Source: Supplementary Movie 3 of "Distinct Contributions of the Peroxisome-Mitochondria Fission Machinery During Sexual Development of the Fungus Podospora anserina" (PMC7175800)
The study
The authors delete the genes for two proteins, FIS1 and DNM1, in this filamentous fungus and examine peroxisomes and mitochondria in vegetative hyphae and during sexual development, comparing mutants with the wild type.

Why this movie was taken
It is the wild-type reference, with neither gene deleted, for two-colour live imaging of both organelles. It shows a growing hypha. Left, green: FOX2-GFP, a fatty-acid beta-oxidation enzyme tagged at its own locus, marking peroxisomes. Centre, red: MTS-mCherry, mCherry carrying a mitochondrial targeting signal (from ATP9-7), marking mitochondria. Right: merge of the two; there is no bright-field image. By the paper's methods, colonies were grown for 24 h at 27°C on M2 agarose and imaged live by confocal microscopy, with all channels collected simultaneously. The printed clock is in min:sec and runs from 00:00 to 02:00 over 96 frames, about 1.3 s apart if evenly spaced. Scale bar 5 µm.

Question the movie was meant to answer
What do peroxisomes and mitochondria look like in a wild-type hypha, how are they distributed, and how do they behave over time?

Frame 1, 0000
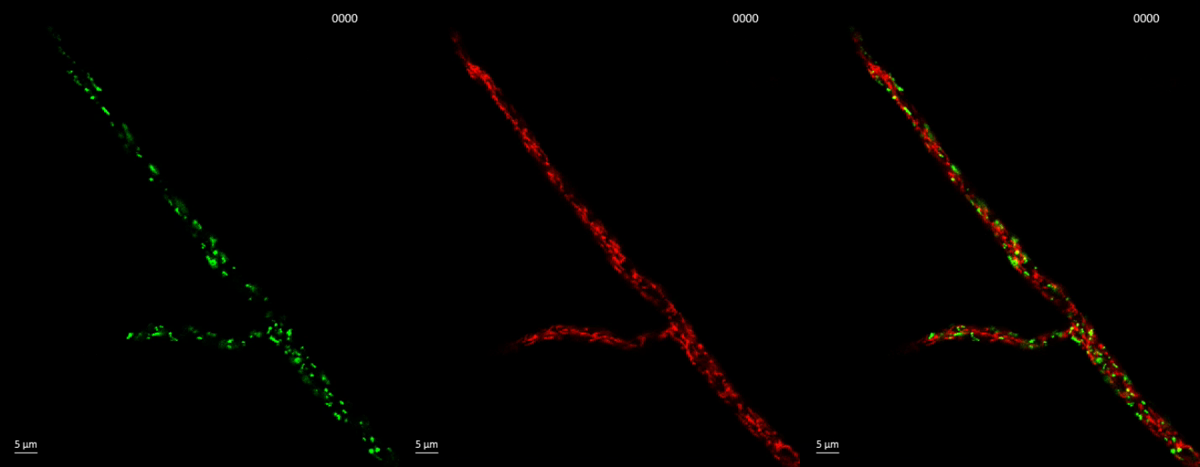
A wild-type Podospora hypha and its side branch carry two organelle populations that share division machinery. Peroxisomes, marked by FOX2-GFP in their matrix, break down fatty acids by beta-oxidation; mitochondria, marked by MTS-mCherry, respire and can also oxidise fatty acids in filamentous fungi. In other fungi, the tail-anchored protein FIS1 helps recruit the dynamin-related GTPase DNM1, which assembles around either organelle and constricts it, while microtubule motors distribute the organelles along the cell. This strain has both genes intact, so it sets the baseline for organelle shape, spread and movement against which the deletions are judged.

At the start, the mitochondria form short threads and tubules lying mostly along the hyphal axis, packed almost continuously through the trunk and into the branch. The peroxisomes are separate and much smaller, mostly dots with some short rods, scattered along both filaments and locally crowded, as near the branch point. Such a mix of dots and rods is what ongoing elongation and division would probably give, though a still cannot show it. Many peroxisomes lie against mitochondria, but most signal stays distinct; overlap may mean contact or just stacking within the optical section. The fading ends probably leave the focal plane, so they cannot be read as organelle-free.

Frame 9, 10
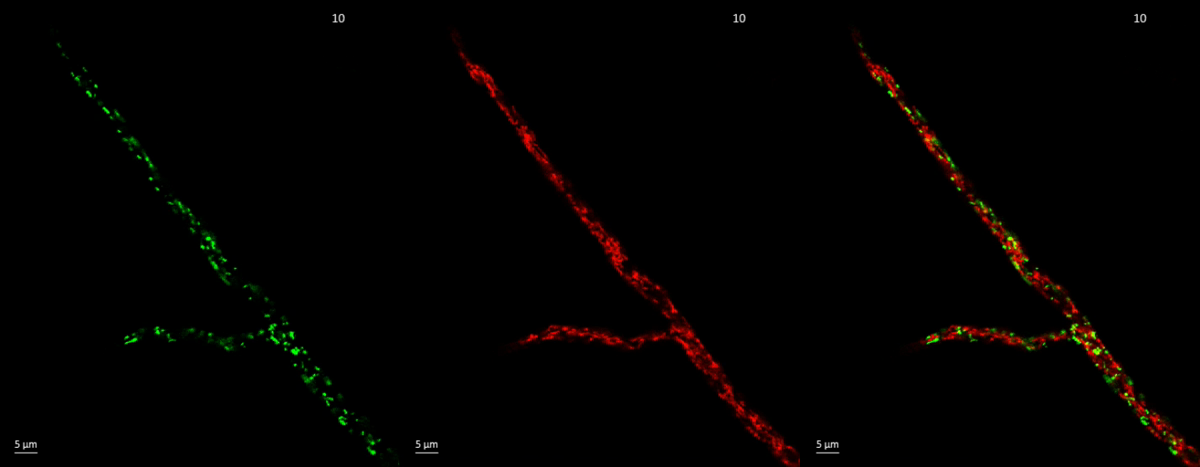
Over these ten seconds the hypha lets many peroxisomes rest while it moves others, and keeps its overall organelle layout. Roughly a third of the dots are still within about half a micrometre of their starting places, most clearly in the trunk just above the branch point. Others regroup: the crowd in mid-trunk loosens into more separate dots, and those at the branch junction rearrange without emptying it. Farther up the trunk one dot creeps about 2 µm away from the branch point while a neighbour a few micrometres ahead of it stays still. Mitochondria are steadier still: the dense stretches and axial threads stay recognisable, with only small changes in their fine pattern.

The mixture of resting and moving neighbours argues against cytoplasm streaming in bulk, which should carry both organelles together. In Ustilago most peroxisomes make short undirected movements while a few run along microtubules by hitchhiking on early endosomes, which also happens in Aspergillus (PMC5176036); the same division of labour is probable here. Some changes inside the crowds may be organelles crossing the focal plane, so no division can be claimed. Peroxisomes that move also change mitochondrial neighbours, so much of the apparent contact is probably brief or simple overlap.

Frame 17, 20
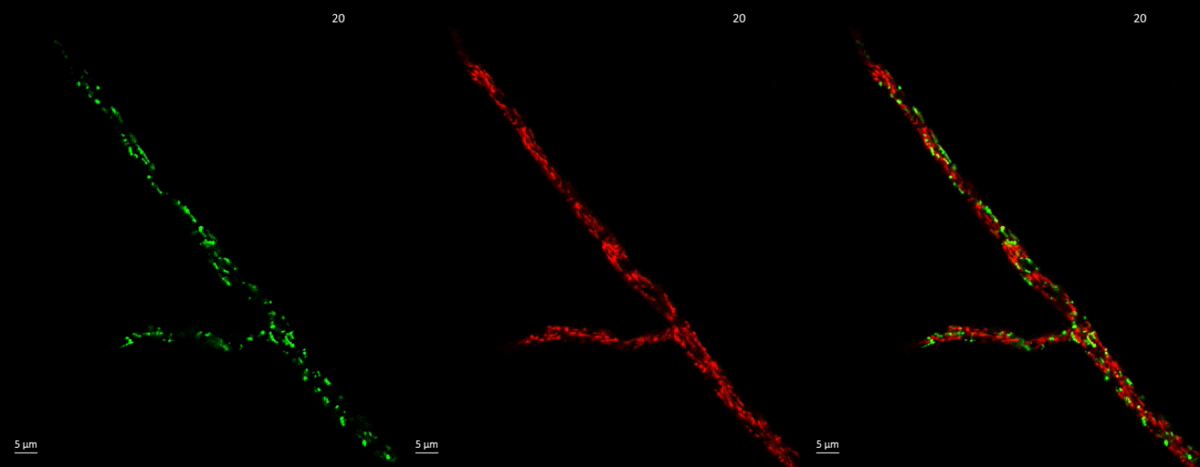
The hypha now carries a peroxisome rod along the trunk toward the branch point while the mitochondrial layout holds its place. In the upper trunk a rod that had been resting leaves at about 11 s and covers nearly 10 µm by 17 s, about 1.3 µm/s, passing mitochondria that do not move with it. Motor transport along a microtubule is the most likely cause; in Podospora at 37°C, peroxisome runs average 6.7 µm in both directions (PMC12427119).

Above the branch point, the dense mitochondrial patch stays put, while the peroxisomes that overlapped it thin out and others gather along its far side, away from the branch, so much of the overlap is transient rather than stable tethering. Farther along the trunk, axial streaks become common and several keep their shape for many seconds, so they are real rods or files of touching peroxisomes rather than dots smeared by movement. That alone does not show growth before division.

Just above the junction, mitochondria border a dim interior that persists throughout, probably because a nucleus or vacuole excludes them. The side branch keeps both organelles and shows no clear tip extension, which is unsurprising over ten seconds.

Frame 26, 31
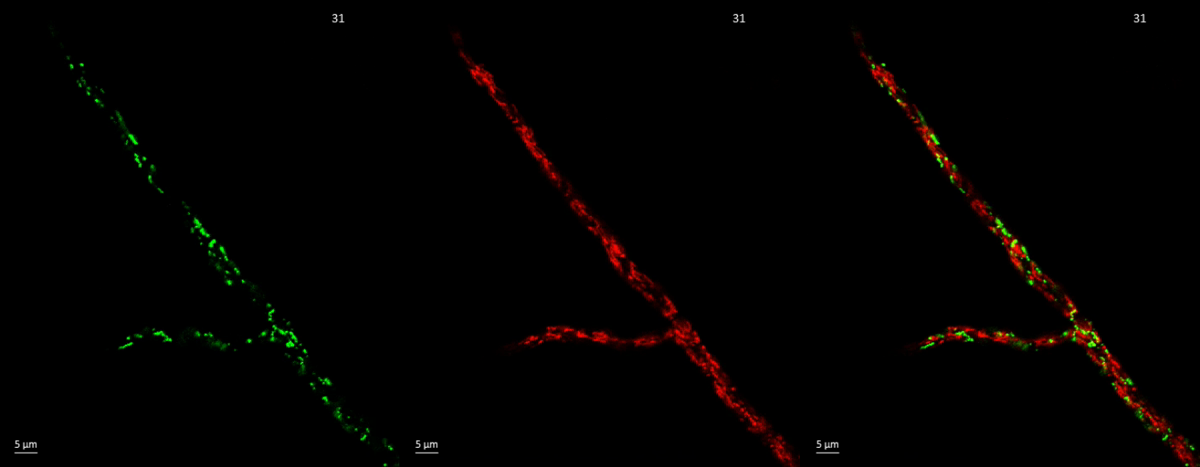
The hypha's peroxisomes bunch up again in the mid-trunk, showing that their spacing there fluctuates rather than drifting steadily one way. A loose axial file forms on the side of the trunk away from the branch point, then breaks into a compact crowd over the dense mitochondrial patch that had been thinning out earlier. A sparse stretch opens between this crowd and the peroxisomes farther along. Mitochondria run through that stretch with little change, so the cytoplasm has not been displaced in bulk. Short microtubule-based runs and pauses would fit, but individual tracks cannot be followed, and some dots may have left the focal plane.

Several peroxisomes in the side branch roughly keep their places, so mobility is uneven, perhaps because some are tethered. Short rods near the branch's far end and in the upper trunk persist over several seconds, making scan blur a less likely explanation for them; they are probably elongated peroxisomes or closely apposed dots. No constriction or division is resolved.

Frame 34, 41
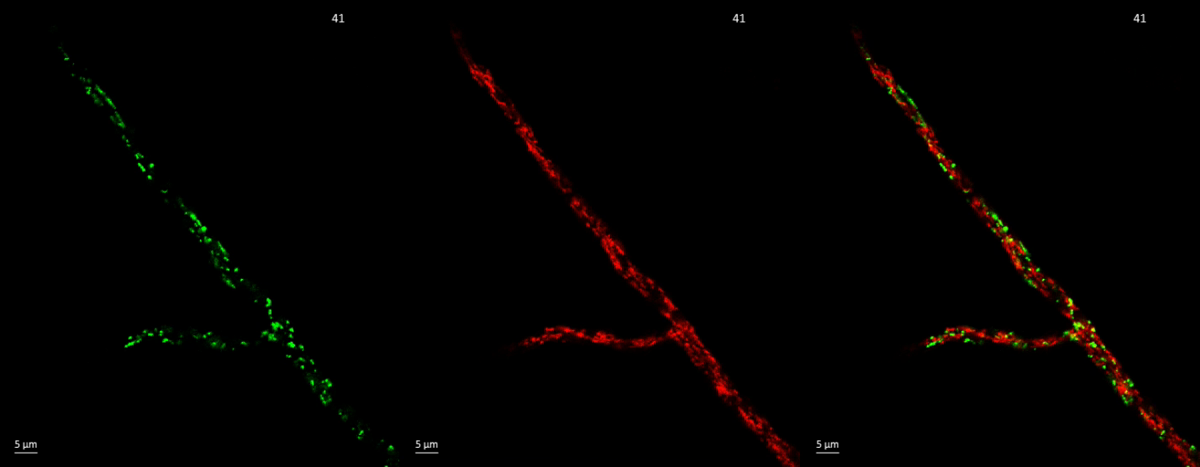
The hypha transports a peroxisome rod along the upper trunk while its mid-trunk crowd stays in place. The bright rod on the side of the trunk away from the branch leaves its resting place just after 31 s and moves about 9 µm farther from the branch point by 40 s, roughly 1 µm/s, stretching into an axial file as it goes. An earlier rod ran the opposite way, so transport is bidirectional, as expected of opposing microtubule motors. Mitochondria along the route stay where they were, which rules out bulk flow there.

The mid-trunk crowd loosens into a compact cluster and, nearer the branch point, a looser set of dots around a dim interior; local groupings can therefore last ten seconds or more even while their members shift. The sparse stretch beyond it persists, and so does a small group of dots on its far side, which suggests these peroxisomes are confined or tethered while others move.

Below the junction, peroxisomes gather into a tighter group around a dense mass of mitochondria, and a gap opens in the mitochondrial threads just beyond, through parting or loss from focus. In the side branch, the rod near the far end looks beaded; that could be division, but also rotation or separation of neighbours, and no completed separation is resolved.

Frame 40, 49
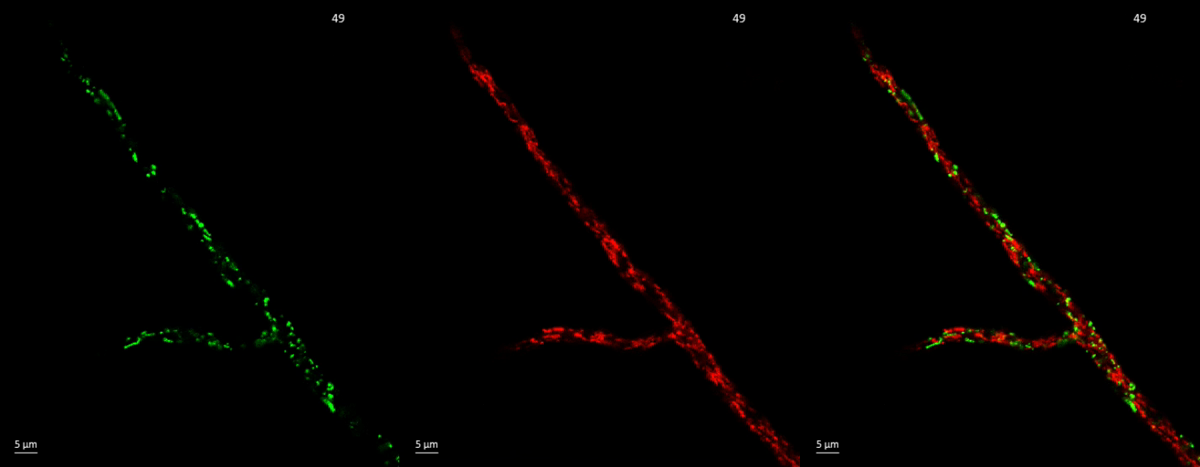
The hypha now moves mitochondria too: below the junction a dense mitochondrial mass slides about 2.7 µm toward the branch point in under eight seconds. The peroxisomes beside it do not follow. One group on the side of the trunk away from the branch stays put as the mass leaves it, and another on the opposite side draws together into a compact, elongated cluster slightly farther from the junction. Both organelles can therefore be repositioned, but separately, which fits individual motor-driven shifts better than flow of the cytoplasm.

At the branch junction, the bright cluster spreads into smaller dots, many strung along the trunk just below; some may have supplied the elongated cluster, but none can be followed across. The mid-trunk crowd thins mainly on its junction side, while its upper part sharpens into an axial file along the edge away from the branch, where files have formed before. A repeatedly used microtubule track is a plausible cause. Mitochondria there and higher up change only finely.

At the side branch's far end, the beaded signal again looks like a continuous rod, which weakens division as the explanation for its earlier appearance; rotation, focus or close apposition fits better.

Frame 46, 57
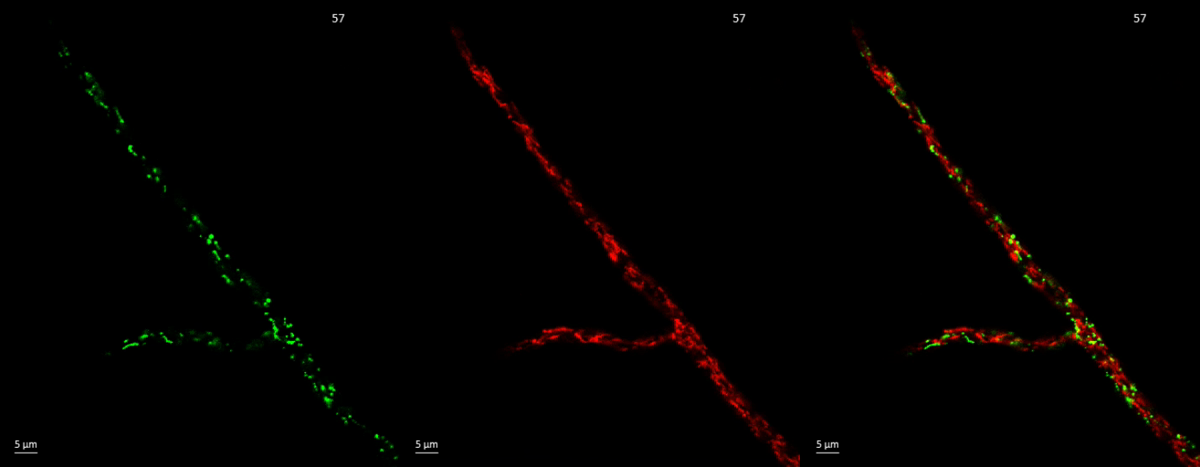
The hypha shifts its mid-trunk peroxisomes a few micrometres toward the branch point. Over about three seconds part of the axial file collapses into a compact clump at the upper end of the dense mitochondrial patch, then spreads over the patch as separate dots and a short rod, while a second clump stays behind where the file had been. The patch itself barely moves, so this looks like a local, probably motor-driven shift rather than flow, although members cannot be followed singly.

In the upper trunk the long axial file breaks in two. One part moves a few micrometres farther from the branch point by 54 s and fades there; the other stays as a rod about 4 µm long. The two regions thus move peroxisomes in opposite directions within seconds of each other. Below the junction the elongated cluster loosens, while dots appear in the sparse stretch beyond it and others regroup at the junction itself; focus changes could contribute.

The side branch is calmer: its far-end rod persists, and a kinked rod nearer the junction holds its shape for several seconds. These are probably elongated peroxisomes or touching neighbours held in place; no division is resolved.

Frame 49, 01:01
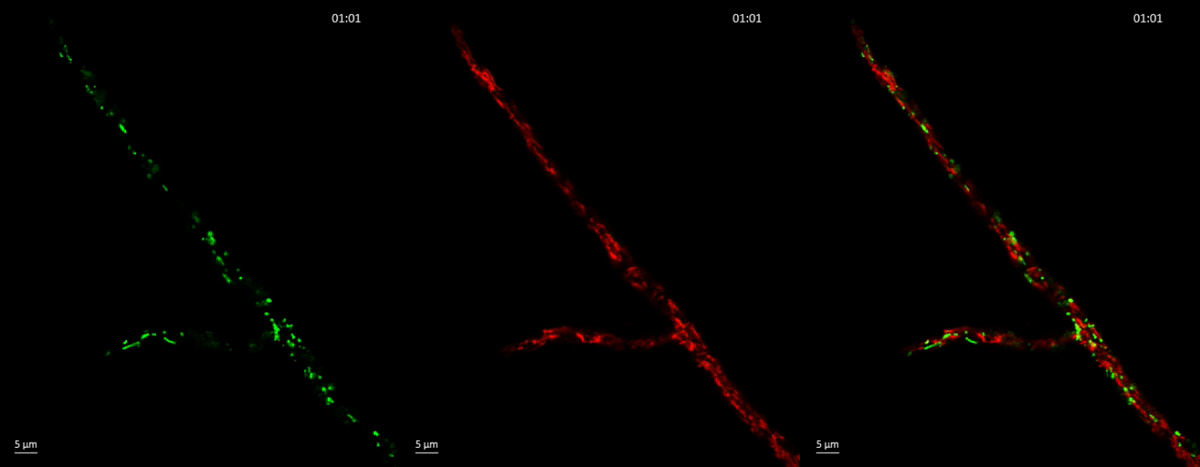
The hypha sends a rod-shaped peroxisome signal away from a small group in the upper trunk. At 57 s the group is one arched, elongated signal; by 58 s a rod about 2 µm long has left it and lies nearly 3 µm farther from the branch point, leaving two dimmer dots behind, and by 59 s it has gone another 2 µm and stopped. A speed of about 2 µm/s indicates motor transport. The parting could be division of an elongated peroxisome, but a rod leaving neighbours it was only touching would look the same.

Elsewhere peroxisomes mostly pause. The mid-trunk group stays on the dense mitochondrial patch, so its shift toward the branch point has not continued. A bright dot at the trunk edge just above the junction and a short rod in the sparse stretch farther up hold their places, perhaps anchored to mitochondria or the cell cortex.

In the side branch, the kinked rod flexes and then straightens without breaking, which favours a single elongated peroxisome. It is roughly 2.5 µm long and the far-end rod nearly 4 µm, so a long rod alone would not indicate failed division. Mitochondria keep their layout, but both organelles begin to dim in the upper and middle trunk and the inner side branch, so these parts are tilting out of focus.

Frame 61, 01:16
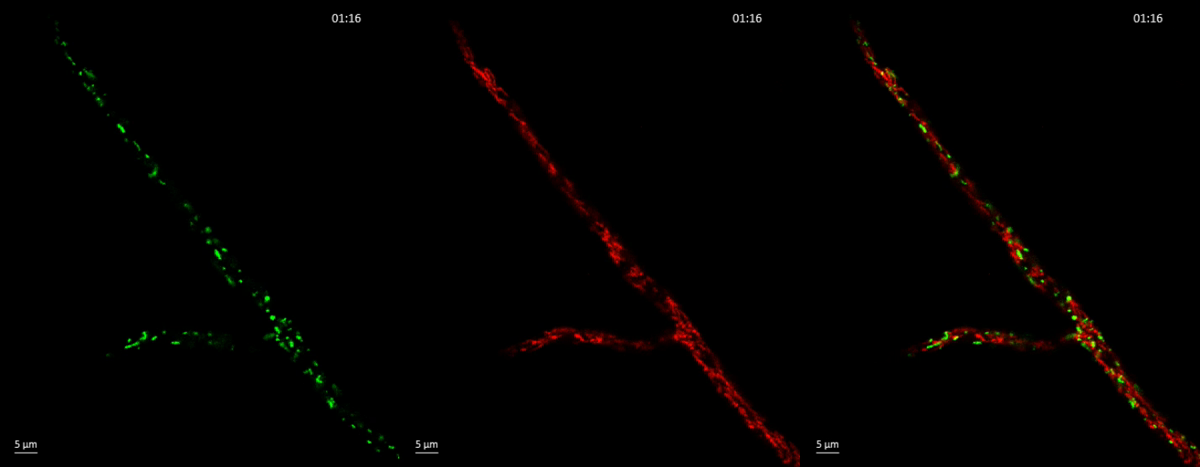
The hypha tilts partly out of the focal plane and comes back, so its mid-trunk peroxisomes fade and return without having left. By 01:04 the bright group is reduced to faint dots, and the mitochondria of the patch beneath dim at the same time; by 01:11 both have largely recovered and bright dots lie on the same patch, one later over its centre as a short, thick rod. Because the two organelles fade together, this is loss of focus and not peroxisomes moving through the hypha's depth. The upper trunk dims and recovers similarly, less completely, and the inner part of the side branch stays dim, so peroxisomes there cannot be counted.

The bright dot just above the junction stays in focus and holds position throughout, which fits anchoring, while the junction cluster beside it spreads into separate dots.

In the side branch, the formerly kinked rod shortens, briefly lengthens, then looks short again. That reversal fits tilting through the optical section better than division; no paired daughters are resolved. More dots line the middle of the branch, through local movement or entry into focus.

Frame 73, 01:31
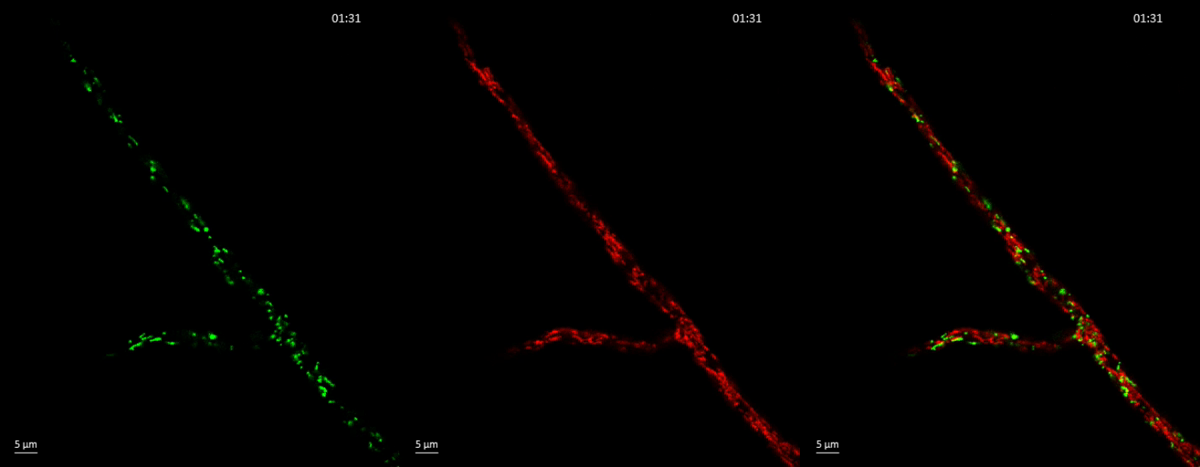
The hypha moves its apparently anchored peroxisome in two quick steps. The bright dot just above the junction rests until 01:20, jumps about 1 µm away from the branch point by 01:21, rests again until 01:28, and makes a second step of about 1 µm by 01:30. Mitochondria around it do not make these steps, so the hypha itself has not shifted. Brief release and recapture, or short motor pulls on a tethered organelle, would explain movement of this kind; neither is reported by the markers.

A second bright dot, at the upper end of the dense mitochondrial patch by 01:18, instead creeps steadily, about 1.7 µm away from the branch point by 01:31, as smaller dots rearrange over the patch. Either signal could be several peroxisomes together.

The junction group breaks into finer dots, while peroxisomes farther down the trunk line up by 01:23 and form a denser group by 01:31. Exchange between the two is plausible, but no individual can be followed across.

In the side branch, a bright dot appears midway only at the end, through a quick run or entry into focus; short rods remain toward its far end, without resolved division. Brief dimming of both organelles in the upper trunk around 01:23 suggests focus change, not departure.

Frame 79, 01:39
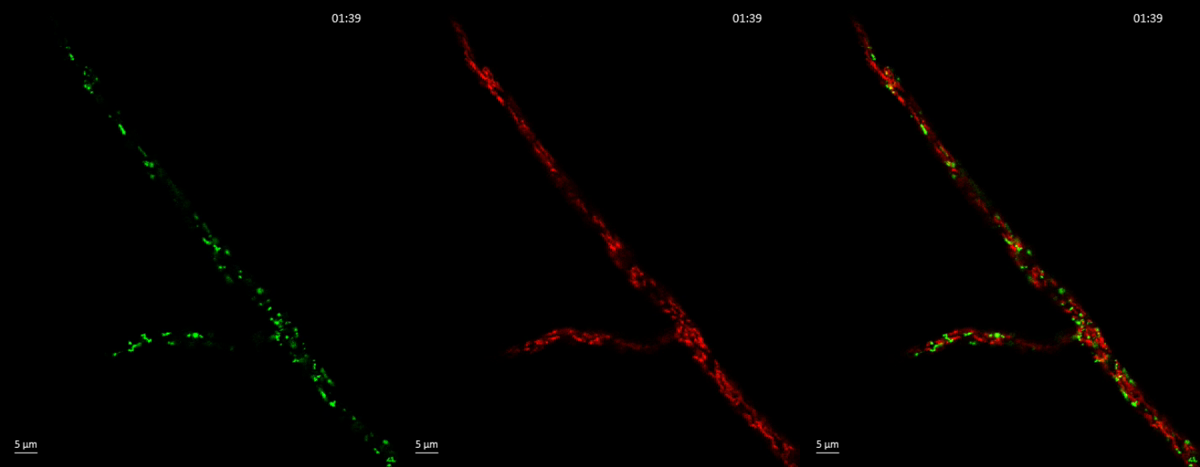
The hypha now shows peroxisome runs in opposite directions. In the side branch, the bright dot that appeared at 01:31 moves about 2.5 µm toward the branch's far end in one frame interval, roughly 2 µm/s, goes about 1 µm farther, and from 01:34 stays put where a dimmer peroxisome was already resting. Mitochondria around it hardly shift, so transport along a microtubule is more likely than flow or diffusion. It probably came out of the defocused inner part of the branch, so transport and entry into focus may both explain its appearance.

In the upper trunk, a rod about 2 µm long runs 4 µm toward the branch point between 01:34 and 01:36, then turns and has come halfway back by 01:39. As it returns, a thinner rod beside it moves on toward the branch point. A reversal and two opposite paths within a few micrometres cannot come from flow; opposing motors on microtubules fit best.

The dot above the junction keeps its position throughout. The one at the upper end of the dense mitochondrial patch holds until about 01:36, shifts toward the junction by 01:37, and can no longer be singled out at 01:39. By then both organelles dim just above the patch, so that sparse stretch partly reflects focus. Rods in the outer branch join and separate again; no division is resolved.

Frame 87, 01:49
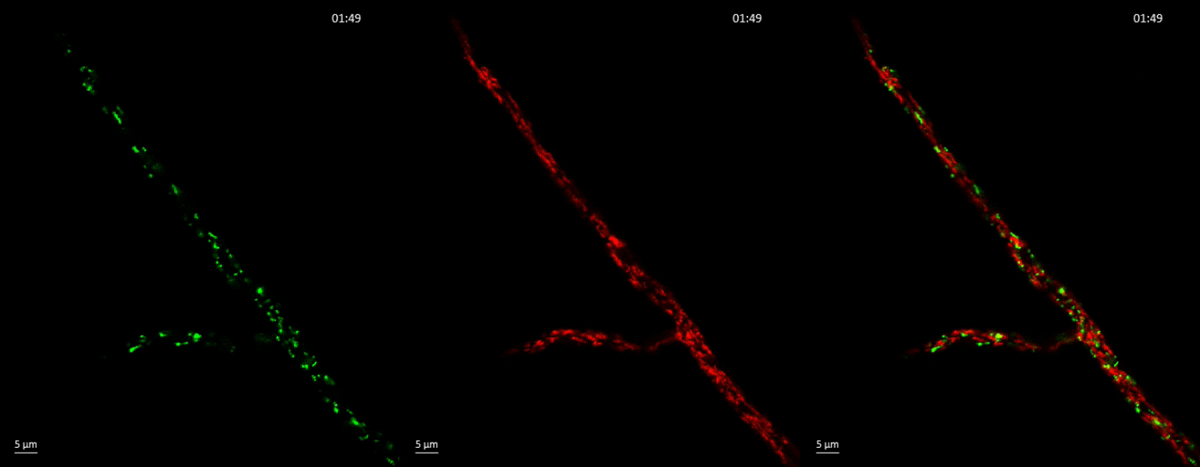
The hypha keeps its two brightest paused peroxisome signals in place while moving others along the trunk. In the side branch, the peroxisome that ran and stopped by 01:34 is still within half a micrometre of that place 15 seconds later, so its run probably ended in capture rather than a momentary stall. The dot above the junction dims around 01:45 and is bright again in the same place by 01:48, which fits slight movement through the focal plane while anchored.

In the upper trunk, a peroxisome moves over 3 µm away from the branch point between 01:46 and 01:49, about 1.3 µm/s, coming to overlap another signal on its way.

On the mid-trunk mitochondrial patch, the peroxisome group opens out until, by 01:48, dots flank a dim core that also lacks mitochondria, probably a nucleus or vacuole confining both organelles to the periphery. Dots reappear in the sparse stretch above as mitochondria there brighten too, so part of this refilling is focus.

Below the junction, peroxisomes form a bright axial file by 01:42 that becomes separate dots by 01:48, more likely dispersal than division, since no constriction is resolved. Mitochondria keep their layout.

